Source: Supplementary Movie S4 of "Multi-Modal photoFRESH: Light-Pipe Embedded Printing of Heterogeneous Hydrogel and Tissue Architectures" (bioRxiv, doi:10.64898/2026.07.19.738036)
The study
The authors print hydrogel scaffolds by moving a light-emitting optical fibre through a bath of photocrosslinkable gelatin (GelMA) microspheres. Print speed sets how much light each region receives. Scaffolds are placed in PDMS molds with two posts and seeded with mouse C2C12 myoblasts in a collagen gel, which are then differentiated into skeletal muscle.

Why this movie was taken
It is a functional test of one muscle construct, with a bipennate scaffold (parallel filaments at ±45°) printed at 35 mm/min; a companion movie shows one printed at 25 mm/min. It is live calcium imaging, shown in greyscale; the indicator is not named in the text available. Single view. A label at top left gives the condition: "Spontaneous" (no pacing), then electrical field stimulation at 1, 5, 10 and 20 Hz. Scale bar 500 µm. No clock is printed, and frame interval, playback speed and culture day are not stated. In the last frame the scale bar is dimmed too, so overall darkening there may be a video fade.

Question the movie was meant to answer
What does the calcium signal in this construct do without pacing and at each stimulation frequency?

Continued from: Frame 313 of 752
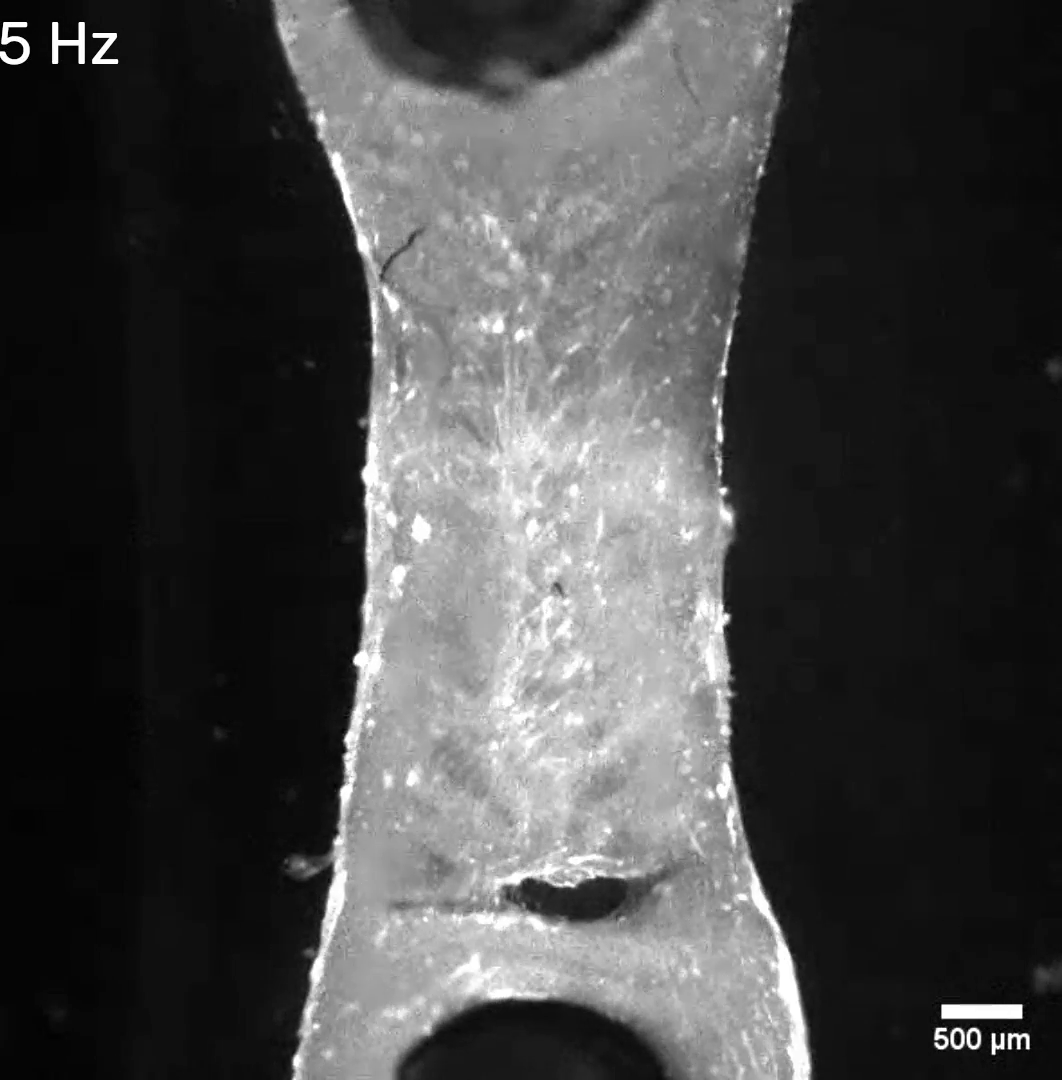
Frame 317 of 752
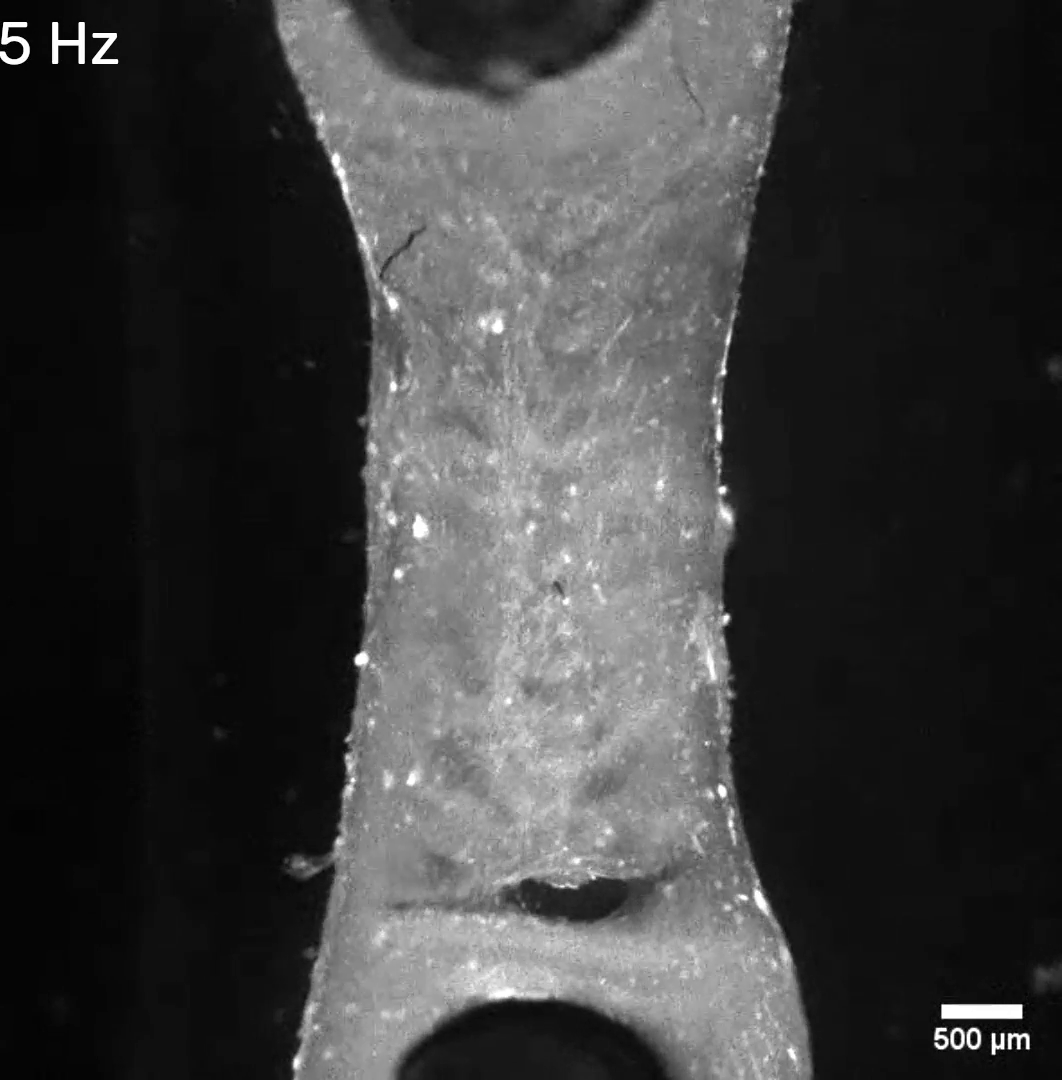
Most of the muscle is now clearing calcium after a shared 5 Hz response, while one bundle runs slightly behind. The midline streaks, gap rim and opposite free edge fade over about four frames to near the level between pulses, with the scale bar still at full brightness. This fall after a fast rise fits SERCA uptake plus indicator unbinding, and shows that the transients have not fused.

The dense edge patch is at its fullest when the rest is already falling, then collapses to a few narrow streaks. It did the same after the previous peak, so this looks like a short, repeatable delay rather than missed pulses or independent firing. Later threshold crossing, slow spread of excitation within the bundle or a slower calcium rise could cause it. The joint flare suggests its myotubes share a trigger or are locally coupled.

The tissue lengthens as calcium falls: landmarks near its two ends, drawn together at the peak, move apart by about 10 µm, so relaxation follows clearance within a few frames.

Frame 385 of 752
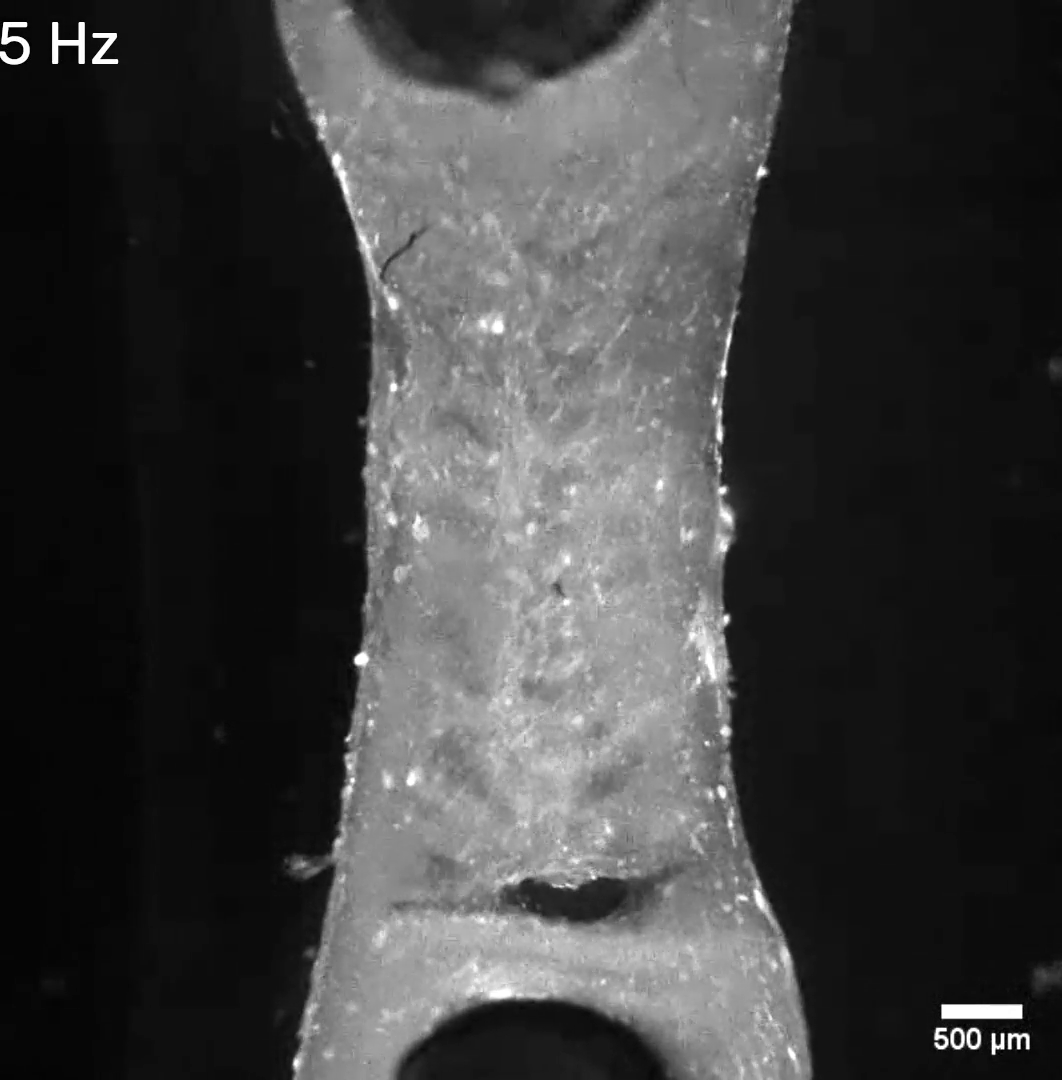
Late in the 5 Hz block, the muscle still releases calcium in shared pulses and clears it between them, so SERCA is probably keeping pace and there is no sign of fusion or tissue-wide fatigue. The midline streaks, gap rim and both free edges brighten together about every six frames, and the resting level shows no clear upward creep since the start of the block. Peaks look taller in some cycles and broader in others mainly because the frames catch different moments of the same transient. Overlaid, the cycles form one repeatable shape: a rise within about a frame and a fall to half in roughly 50 ms, nearly complete by about 100 ms.

The dense edge patch follows every response with the same small delay, roughly 10 to 20 ms, so a frame on the steep rise shows it dim while the midline is already bright. Two small bodies inside the opposite edge rise and fall with the group, supporting excitability. Each transient still brings a twitch of about 20 to 30 µm between landmarks at the two ends, with relaxation between pulses.

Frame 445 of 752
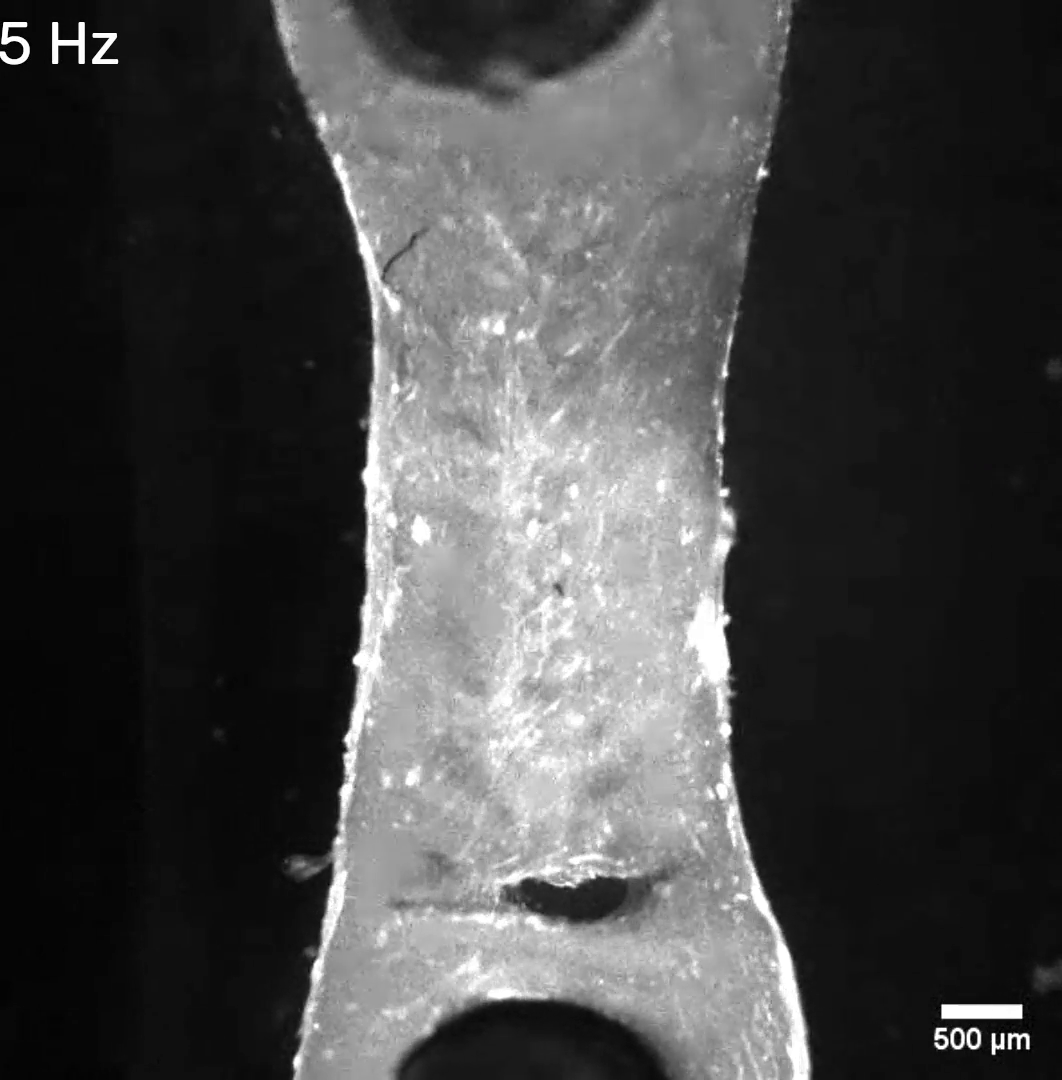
Near the end of the 5 Hz block, the myotubes still release calcium together and clear most of it before the next release. Two shared responses, about six frames apart, reach similar strength along both free edges, the midline streaks and the gap's rim. The level between them is no higher than earlier in the block. SERCA is therefore probably still keeping pace, with no sign of fusion or fatigue.

The dense edge patch flares with the group both times, keeping a few narrow streaks briefly as the rest fades. This fits a bundle that follows each pulse reliably with a slight delay. Differences in how long a response seems to last come from where the frames fall within it.

The upper waist on the patch's side stays dim, perhaps holding few excitable myotubes. The lower rounded pair changes no more than the tissue around it. Each release is matched by a twitch, with landmarks near the two ends approaching by about 25 to 30 µm and relaxing between pulses, so contraction is small but clearly coupled to calcium.

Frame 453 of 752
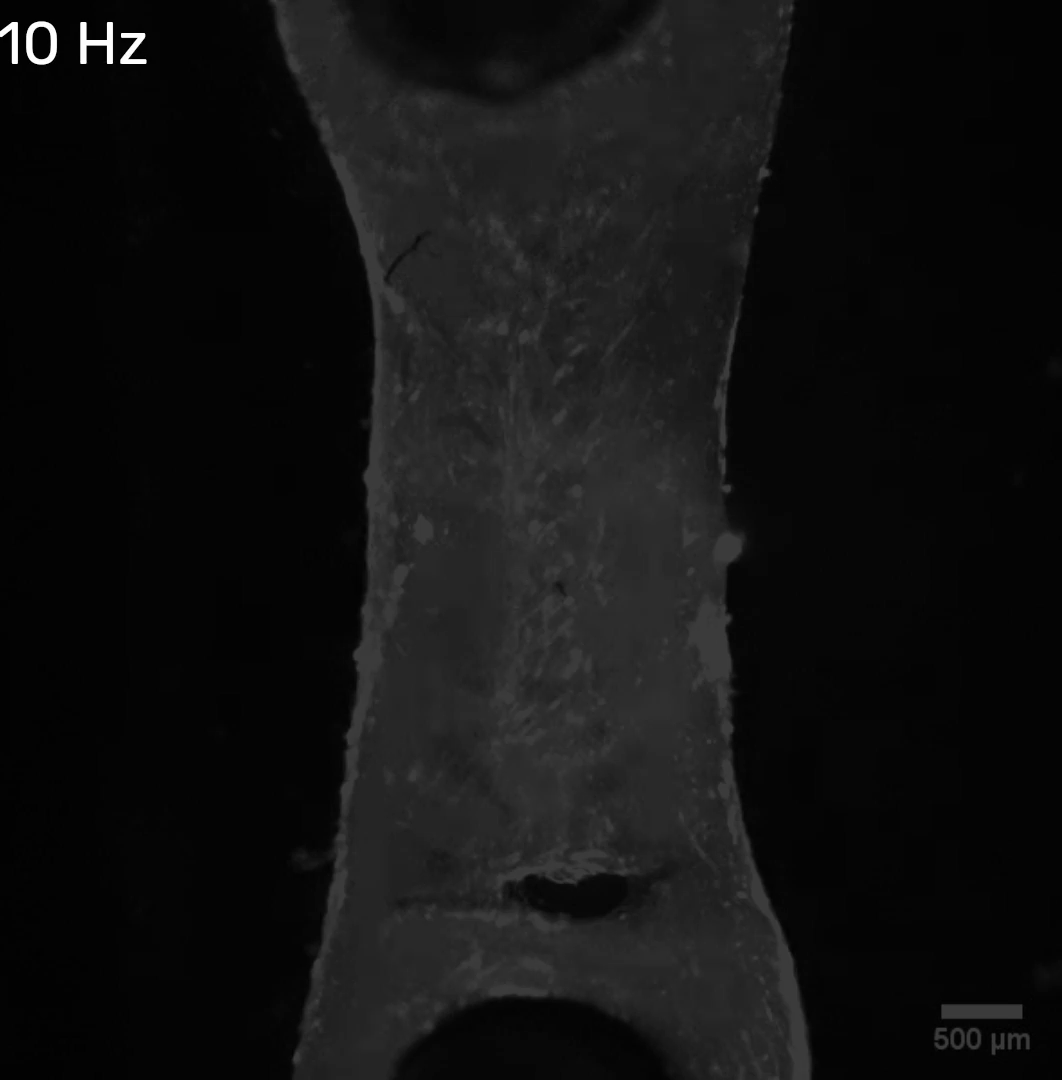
The myotubes are already releasing calcium together as the 10 Hz block opens, after clearing it at the end of the 5 Hz block. In that last 5 Hz response, the free edges fall to the level of the surrounding tissue and the dense edge patch shrinks to narrow streaks, a larger loss than the video fade gives the scale bar.

The 10 Hz frame is also mid-fade, so its darkness does not mean low calcium. With the scale bar about as dim as in that final clearing phase, both edges, the oblique midline streaks, the gap's rim and the dense patch now stand well above the tissue. The body inside one edge rises with them, supporting its excitability.

The muscle is also shorter. Landmarks near its two ends are about 25 µm closer than at the last 5 Hz peak and about 50 µm closer than between those pulses, and the posts have moved inward by a further 40 µm or so. Summing twitches could do this, but it happened between clips, so compaction or settling is possible. Pulses 100 ms apart leave SERCA half the time; one active frame cannot separate a single transient from fusion, and the brightest areas look clipped.

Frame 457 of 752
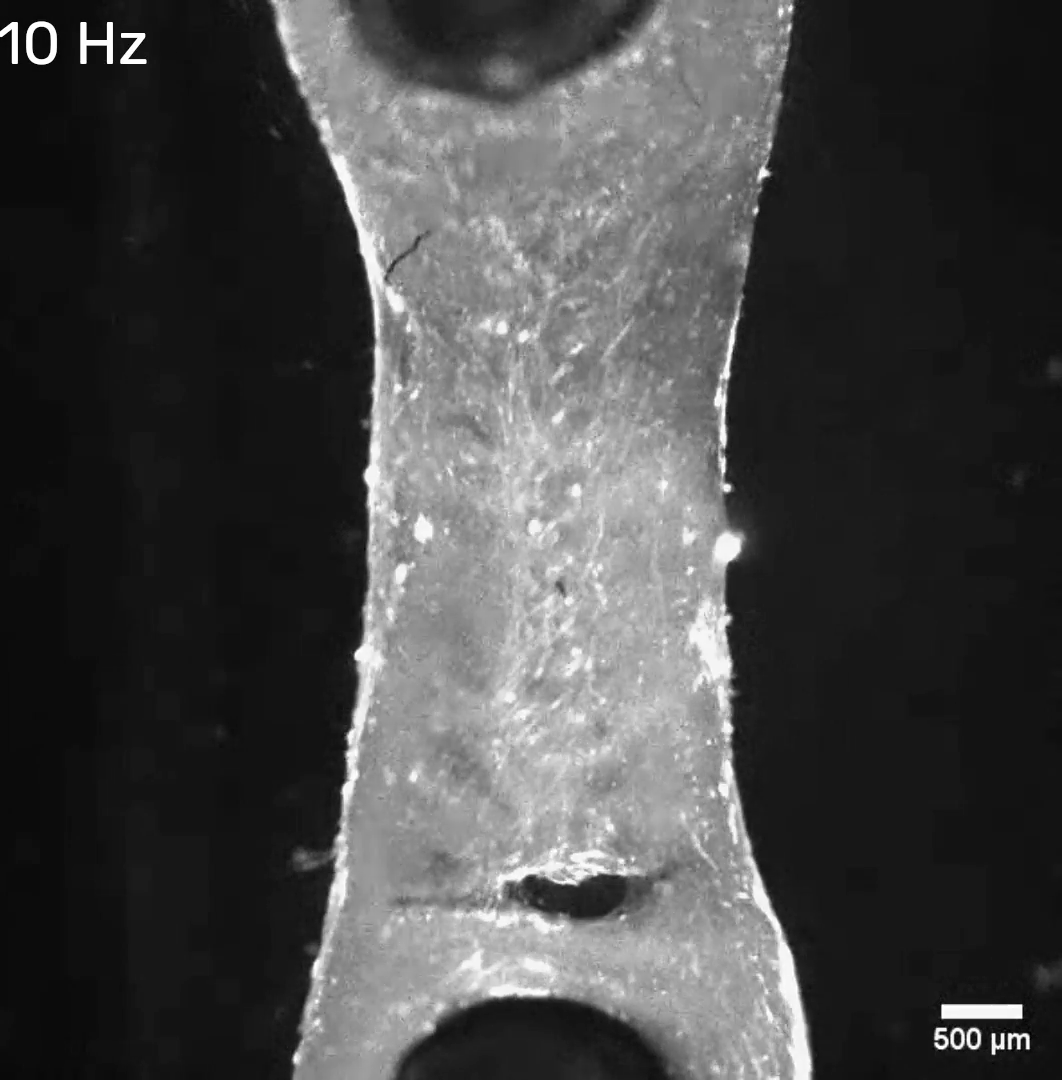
The myotubes hold calcium high as the 10 Hz block opens, then start to clear it, so this first response is not a fully fused, tetanus-like plateau. While the scale bar is still fading in, both free edges and the dense patch form broad, solid bands as bright as the bar. Once the bar is close to full brightness, those bands thin and the patch breaks into streaks. The fade can only brighten the tissue, so this opposite change is real, probably SERCA uptake.

Clearance looks partial: midline streaks, the gap's rim and some edge cells remain bright. At the spacing seen for 1 and 5 Hz, 10 Hz pulses should fall about three frames apart, leaving time for only part of the decay. Residual calcium could then accumulate, but no second rise is visible yet.

The tissue lengthens by less than 10 µm during this fall and stays far shorter than it was between 5 Hz pulses. That fits twitches that no longer relax fully, an unfused tetanus, though part of the shortening appeared together with an inward step of the posts between clips.

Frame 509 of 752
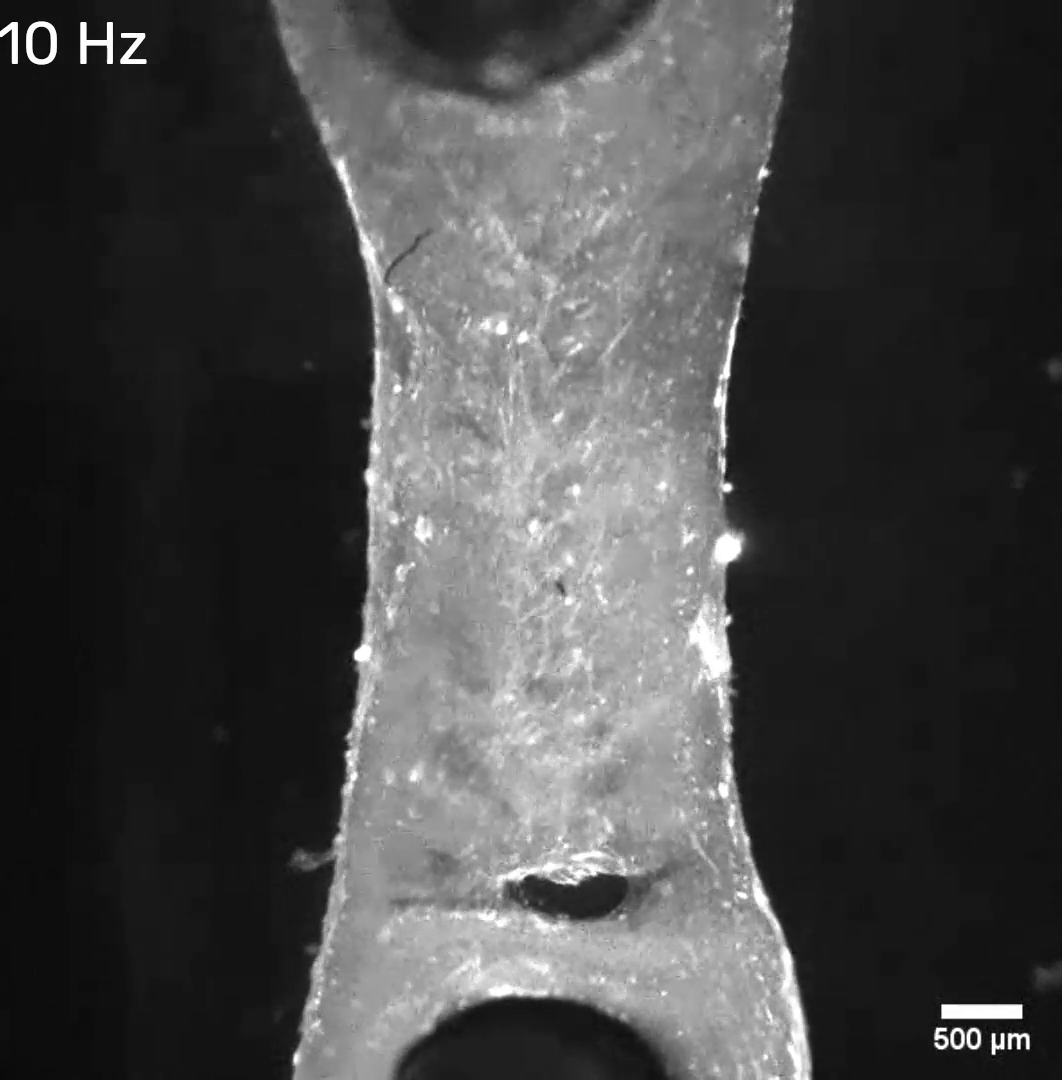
At 10 Hz the myotubes still release and clear calcium, so the muscle has not settled into a smooth, tetanus-like plateau, but the swings are smaller than at 5 Hz. Both free edges, the oblique midline streaks and the small bodies inside one edge go from low to bright, then fade over the next four frames to below the partly cleared level at the block's opening.

Low points look about six frames apart, but pulses should come about every three, and the frames compared are two apart, too coarse to follow them. Through this block the tissue seems to shorten before calcium rises and the dense patch to lead the midline, the reverse of 5 Hz. That reversal is what undersampling a faster rhythm produces, so the myotubes probably answer every pulse rather than every second one.

The patch's core stays solid because it is clipped, though it swings with the group. Landmarks near the two ends move by only about 10 µm around a shortened length and never return to their 5 Hz resting distance. Relaxation is therefore incomplete, as in an unfused tetanus.

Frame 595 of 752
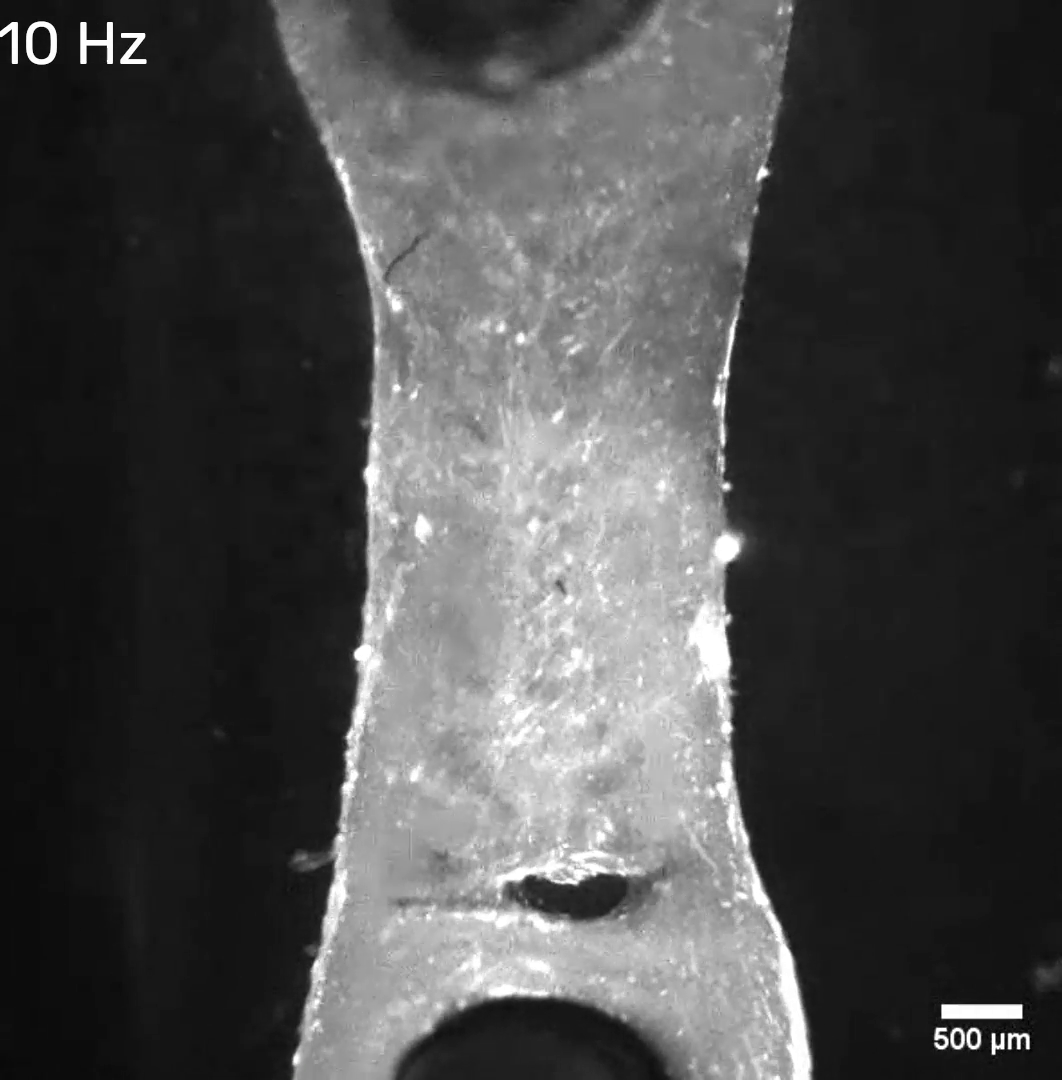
Late in the 10 Hz block, the myotubes still release calcium in shared waves and clear part of it between them. The lower midline streaks, gap rim and lower free edges fall from bright to dim within about two frames, then are bright again about six frames after the previous high. SERCA therefore probably still prevents a smooth plateau. The wave spacing is unreliable, because frames two apart cannot follow pulses about three frames apart.

Some cells differ. Of the two bodies inside the edge opposite the dense patch, the lower is brighter at one group high than at the next, while the upper does the reverse and also brightens between, so both may skip or fire off the beat. The patch itself swings with the group, its brightest part clipped.

The upper midline has dimmed by roughly a tenth since the earlier frame, at its highs and lows alike, so its held calcium level has fallen more than its response to each pulse. The tissue has also lengthened by about 10 µm over the block. Partial fatigue fits both changes, and dye bleaching alone would not lengthen the muscle.

